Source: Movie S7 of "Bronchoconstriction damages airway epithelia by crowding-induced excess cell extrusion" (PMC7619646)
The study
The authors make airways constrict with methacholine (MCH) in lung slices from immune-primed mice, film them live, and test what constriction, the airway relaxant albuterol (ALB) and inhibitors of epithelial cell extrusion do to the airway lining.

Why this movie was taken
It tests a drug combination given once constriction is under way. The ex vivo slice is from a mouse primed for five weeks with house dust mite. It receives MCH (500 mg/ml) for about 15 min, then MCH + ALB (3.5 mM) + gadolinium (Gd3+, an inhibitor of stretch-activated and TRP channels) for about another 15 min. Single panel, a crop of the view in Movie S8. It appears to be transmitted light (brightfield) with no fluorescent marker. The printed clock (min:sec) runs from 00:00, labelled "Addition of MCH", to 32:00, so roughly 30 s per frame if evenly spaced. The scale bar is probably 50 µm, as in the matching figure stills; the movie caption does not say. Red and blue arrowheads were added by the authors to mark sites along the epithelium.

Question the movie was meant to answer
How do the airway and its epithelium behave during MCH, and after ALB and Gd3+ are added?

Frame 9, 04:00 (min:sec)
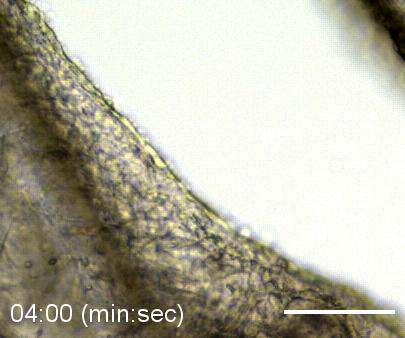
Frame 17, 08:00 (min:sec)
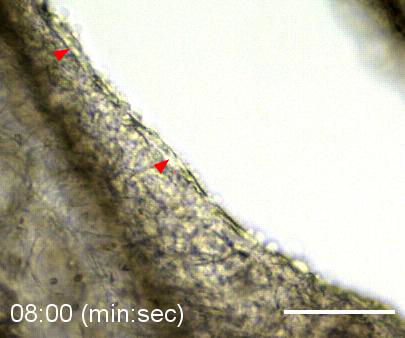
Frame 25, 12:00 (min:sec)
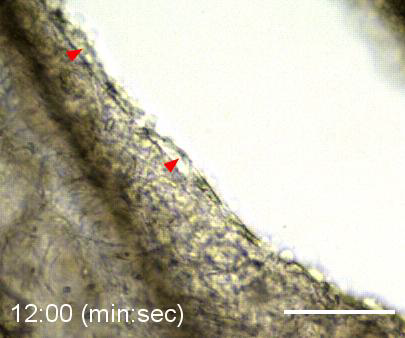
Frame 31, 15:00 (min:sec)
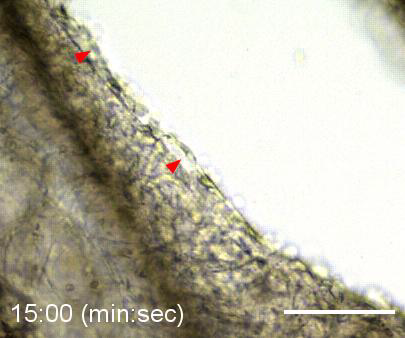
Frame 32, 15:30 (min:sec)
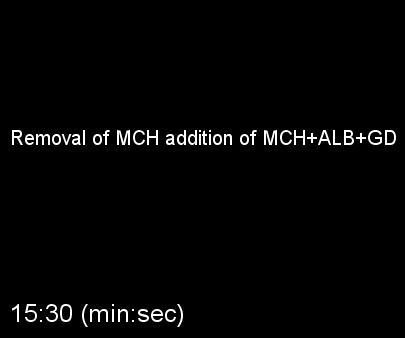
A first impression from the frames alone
The lining separates and roughens although the lumen does not narrow. Seen: superficial strips become distinct from the tissue beneath, and a clear pocket opens by about 09:30 and widens to 15:00, while near and far walls move together and the lumen keeps its width. Expected: damage should follow constriction-driven crowding. Inference: local shear, isometric muscle tension or buckling could be enough without closure. A second cause also needs excluding. Taken literally, 500 mg/ml methacholine chloride (about 196 g/mol) is roughly 2.5 M, which would be strongly hyperosmotic and could shrink, bleb and detach cells without any muscle force. The unit may be a misprint or refer to a stock.

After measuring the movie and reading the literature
Airway lining lifts while the airway stays open
In two filmed lung slices from allergen-primed mice, the airway lining began to lift off its bed during methacholine although the airway did not narrow in the image plane; the cause is untested, and constriction in depth or the very strong drug bath could each explain it.

First, what could not be tested: no movie here has depth information, an osmolality control, an inert-solute control or a muscarinic blocker, so the cause stays open. The main figures could not be viewed.

What is seen. The paper's account is that muscle squeezes the airway and crowds its lining until cells leave. In this movie the lining starts to come away where the airway does not narrow in the picture. Following one spot of tissue, a clear pocket opens at about 07:00 to 08:00, earlier than the first reader said, and widens from 3 to 11.5 pixels by 15:00, in methacholine alone. Open airway width on four lines ends within about 3% of its start and never falls more than about 4% at sampled frames. A focus step at frames 4-5 explains part of the early change in appearance, not the slow widening.

It repeats in S6: a blister rises during methacholine, before albuterol, over a wall that keeps its length to within 1%. In-plane shortening of that wall therefore did not buckle the sheet. That makes two of two recordings with a blister, but two of five examined. S1, S2 and S4 received the same dose and show no blister.

What went against this reading. The tissue tracking did not detect the visible closure in S2, so tissue separation is not evidence against constriction; the width measure itself was not run on a closing airway. S6 lumen area, though above its start, falls 5 to 8% after frame 9 as the lining rises. Most S6 tissue expansion is over before the blister appears. Bed tracking in S8 is weak.

Explanations. Constriction in depth, through the 200 µm slice, would squeeze the lining unseen and keep the authors' account. The bath is the equal rival: the Methods confirm 100 to 500 mg/mL in buffer, about 2.5 M, against 0.1 to 1 mM for maximal narrowing in other mouse slices. Simple cell shrinkage does not fit, because tissue expands and the lining looks thicker; S2 still closes at this dose; and the paper reports damage in live mice at lower doses. Gadolinium protection does not settle it, since gadolinium, at a higher dose, blocks an airway response to hyperosmolar mannitol.

What is new. The source paper, the nearest known work, marks these sites and says large airways constrict less. I did not find it, or a limited search, reporting lifting at unchanged width.

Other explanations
1. Out-of-plane constriction (about 40%, not distinguishable from the leading guess). The airway is cut lengthwise, so muscle hoops run partly through the 200 µm slice; shortening in depth would squeeze cells sideways and lift them unseen. FOR: lining appears thicker, focus step at frames 4-5, paper reports cell height up 196 ± 11% in constricted airways, S2 closes. AGAINST: nothing direct; no depth data. This would keep the authors' crowding account.
2. Isometric muscle tension or local shear (about 10%). FOR: large airways narrow less (Fig. 1B legend). AGAINST: bed under the S6 blister shows no measurable in-plane strain, though truly isometric tension would show none either.
3. Optical or projection effect (about 10%). FOR: focus step, brightfield, one plane. AGAINST: smooth 8-min widening in a tissue-fixed frame, and a plain blister in S6.
The simplest osmotic version (cells shrink and detach) is disfavoured. Fluid drawn beneath the sheet, or chemical injury at molar drug, is untested.

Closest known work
Nearest: PMC7619646 (source, opened). Same detachment sites, already marked by the authors during MCH, and the statement that constriction scales with airway size. Left as new: measured lumen width and bed length during lifting (2 recordings and 1 reliable bed, respectively), and lifting before albuterol.
PMC4989902 (opened): strain tracking in mouse slices; 0.1 mM near-maximal, 1 mM maximal narrowing. No detachment in the passages read; far lower dose.
PMC3795350 (opened): hyperosmolar challenge shrinks dispersed airway cells and relaxes perfused trachea; 0.1 mM gadolinium blocked the electrical response to hyperosmolar mannitol, so Gd3+ protection (10 µM here) does not by itself exclude an osmotic cause. It also reports adherent epithelium refractory to low hyperosmolar steps. No sheet lifting in the passages read.
PMC12400833 (opened): HDM mouse slices at 0.1 µM to 0.1 mM; HDM did not raise ex vivo constriction; different schedule (10 days).
PMC10541889 (abstract listing only, not opened): salt-split skin, a lead only.

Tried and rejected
Thresholded lumen area in S8: rises, but the lumen leaves the frame and drift brings more into view; replaced by width on moving lines. Small S8 lumen: seed missed it, no measurement. S2 threshold area: falls to zero partly because brightness drops below threshold; stills used instead. Tissue tracking as a constriction test: failed on S2, where visible closure gave no convergence, so not relied on. Whole-field expansion as osmotic proof: not specific, and regions differ (S8 lower left 0.98; S6 top 0.99). Tissue brightening during MCH as a sign of dense medium: reverses after the swap although MCH is said to remain. Pocket widths at frames 9-13: algorithm failure. S8 chord tracks under the pocket: weak, supporting only.

